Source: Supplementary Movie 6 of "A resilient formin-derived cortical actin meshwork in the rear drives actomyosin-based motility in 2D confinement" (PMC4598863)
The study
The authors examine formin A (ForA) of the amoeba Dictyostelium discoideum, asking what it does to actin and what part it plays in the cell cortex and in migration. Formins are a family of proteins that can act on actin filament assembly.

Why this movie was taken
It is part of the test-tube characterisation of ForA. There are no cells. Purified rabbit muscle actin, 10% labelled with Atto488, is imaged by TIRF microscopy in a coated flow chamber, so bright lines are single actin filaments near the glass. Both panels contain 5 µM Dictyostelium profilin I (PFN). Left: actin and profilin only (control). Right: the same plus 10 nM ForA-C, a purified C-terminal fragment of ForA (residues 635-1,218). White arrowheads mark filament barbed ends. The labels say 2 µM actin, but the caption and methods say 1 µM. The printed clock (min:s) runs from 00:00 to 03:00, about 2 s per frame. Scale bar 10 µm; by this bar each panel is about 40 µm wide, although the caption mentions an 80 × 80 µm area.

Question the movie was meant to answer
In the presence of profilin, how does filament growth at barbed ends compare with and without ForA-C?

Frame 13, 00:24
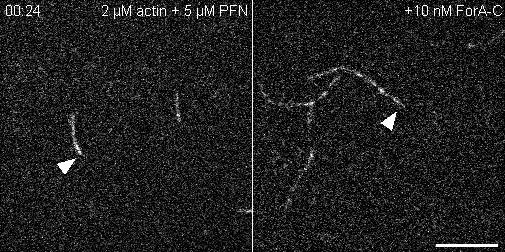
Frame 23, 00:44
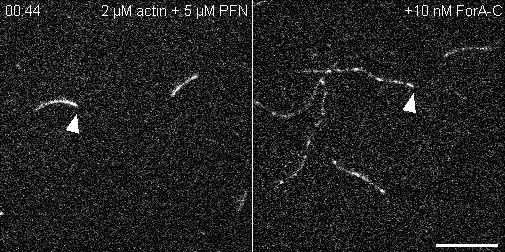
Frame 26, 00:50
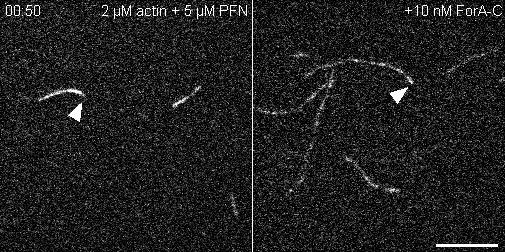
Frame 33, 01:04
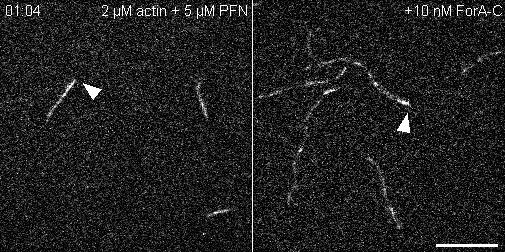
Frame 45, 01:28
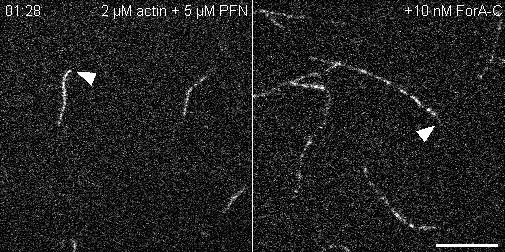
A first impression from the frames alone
One barbed end switches between fast/faint and slow/bright growth several times within three minutes. Seen: measured against bright patches fixed in the polymer, the arrowhead end grows fast until about 00:28, from about 01:10 to 01:34, and from about 02:22 to 02:34. Between these runs it grows near the control pace (about 17 subunits/s). The fast runs lay down faint polymer and the slow spells lay down bright polymer. Inference: if fast means ForA-C is bound and slow means the end is bare, bound times are only about 12-24 s for the two complete runs, roughly 700-1,900 subunits. Rebinding takes about 40-50 s at a nominal 10 nM, an apparent on-rate near 2 per µM per s. Many formins are known to stay on for minutes or longer, so ForA-C would be weakly processive but quick to rebind. The background predicts neither such short residence nor repeated re-engagement.

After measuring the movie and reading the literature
One actin filament switches between two growth speeds
One actin filament growing with the Dictyostelium formin ForA alternates between fast growth that leaves dim polymer and slow, control-speed growth that leaves bright polymer, consistent with the formin leaving its tip and another one later taking its place, which was not tested directly.

What cannot be tested comes first. ForA-C is unlabelled, its concentration is not varied in profilin, and no other movie has both proteins. So the switching is seen, but its cause is inferred.

Formins ride the growing end of an actin filament and feed it profilin-bound actin. How long one stays on decides how long a filament it builds. The source paper gives one mean rate for ForA-C with profilin, about 60 subunits/s against 18 for control (Fig. 2i), from manual tracking.

I traced the marked filament and laid its brightness out behind the tip. Patches fixed in the polymer act as rulers. Four changes of rate are strongly preferred to none (BIC 99 against 262): about 47 subunits/s to 32 s, 16 to 68 s, 74 to 98 s, 13 to 134 s, then about 36. Slow spells left polymer about twice as bright (101-109 against 48-58). Two of two control filaments grew steadily at 15.3-15.4. Of two ForA-C filaments traced, one switched repeatedly and the other changed once, from about 25 to 55.

Several results weaken this. The rate-brightness correlation did not beat circular shifts. My first brightness contrast was smaller. The last fast run is weak, and one earlier segmentation missed it. Controls were measured by the noisier total length, since patch registration on them was inconsistent. The first reader's run times of 12-24 s should be about 30 s, with only one run seen complete.

The best reading is that ForA-C leaves and an end is later re-engaged. Slow growth matches bare ends, not the 6-7 subunits/s plotted for ForA-C without profilin. Dim, fast polymer is an accepted sign of a bound formin. Two events each give k_off near 0.02/s and k_on near 2.8 /uM/s; their ratio, about 8 nM, is near the paper's 4.3 nM, measured differently. A bound formin that stops delivering profilin-actin is not excluded.

The passages read in the paper and supplement do not mention switching, though Fig. 2g shows this filament. The nearest known case is FHOD3, whose short dim bursts were seen in almost the same assay; mDia1 loss is scored the same way, and Spire with Fmn2 gives staircases. This is a new case of a known behaviour. It also cautions that the published mean may describe mainly the bound state: this filament averages about 36. Dwell times on many filaments across a ForA-C titration would decide it.

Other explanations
1. ForA-C stays bound but profilin delivery through FH1 fails in slow spells (about 15%). For: no label on ForA-C. Against: slow rate matches bare ends, not the 6-7 subunits/s of Fig. 2i without profilin. Not excluded.
2. Tip sticking or drag in methylcellulose (about 3%). For: tip lies near the surface. Against: slow growth continues at control pace, and sticking does not predict brighter polymer.
3. Random clumping of labelled actin, explaining brightness though not rate (about 4%). For: control C2 is uneven (about 43-88) and the shift test was not significant. Against: both slow segments are brighter than all three fast ones.
4. Tracing, defocus, drift or repeated frames (about 2%). Against: no repeated frames; patches stay fixed in the polymer; overlays follow the filament.
5. Annealing or an overlapping short filament as the bright blocks (about 1%). Against: blocks lengthen gradually at the tip.

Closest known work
Nearest: PMC12263155 (FHOD3, eLife 2025; opened, passages read). Same: 1 uM actin, 10% Alexa488, 5 uM profilin; dim, about 3-fold faster bursts in filaments otherwise growing at control pace. Differs: 0.1 nM formin, runs about 1 um with frequent pauses before bursts; here one run of about 6 um, pauses not tested.
PMC5969902 (mDia1/mDia2; opened, passages): loss scored as fast-to-slow switch; formin given as a pulse, so rebinding is not followed in that configuration.
PMC10797183 (Fhod tails; opened, passages): dim/fast and bright/slow filaments and the reason; different formin.
PMC3934834 (Spire/Fmn2; opened, passages): staircases of fast growth and arrest, needing two proteins; Fmn2 alone binds bare ends at 7.4e-3 /uM/s.
Openings only: PMC13632457, PMC555941.
Left as new: the behaviour for ForA, and a rough residence time from one filament.

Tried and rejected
- Filament B: skeleton tracing broke at dim stretches, a geodesic tracer ran into noise; a stricter one gave usable lengths to frame 57 with outliers.
- Filament E: abandoned at crossings.
- First brightness windows replaced after tip-offset correction.
- Unconstrained segmentation gave a false 114 subunits/s step at frame 14.
- Patch registration on controls inconsistent and C1 arrowhead polarity doubtful, so only control total length is used.
- Brightness between panels not compared: display scaling unknown.

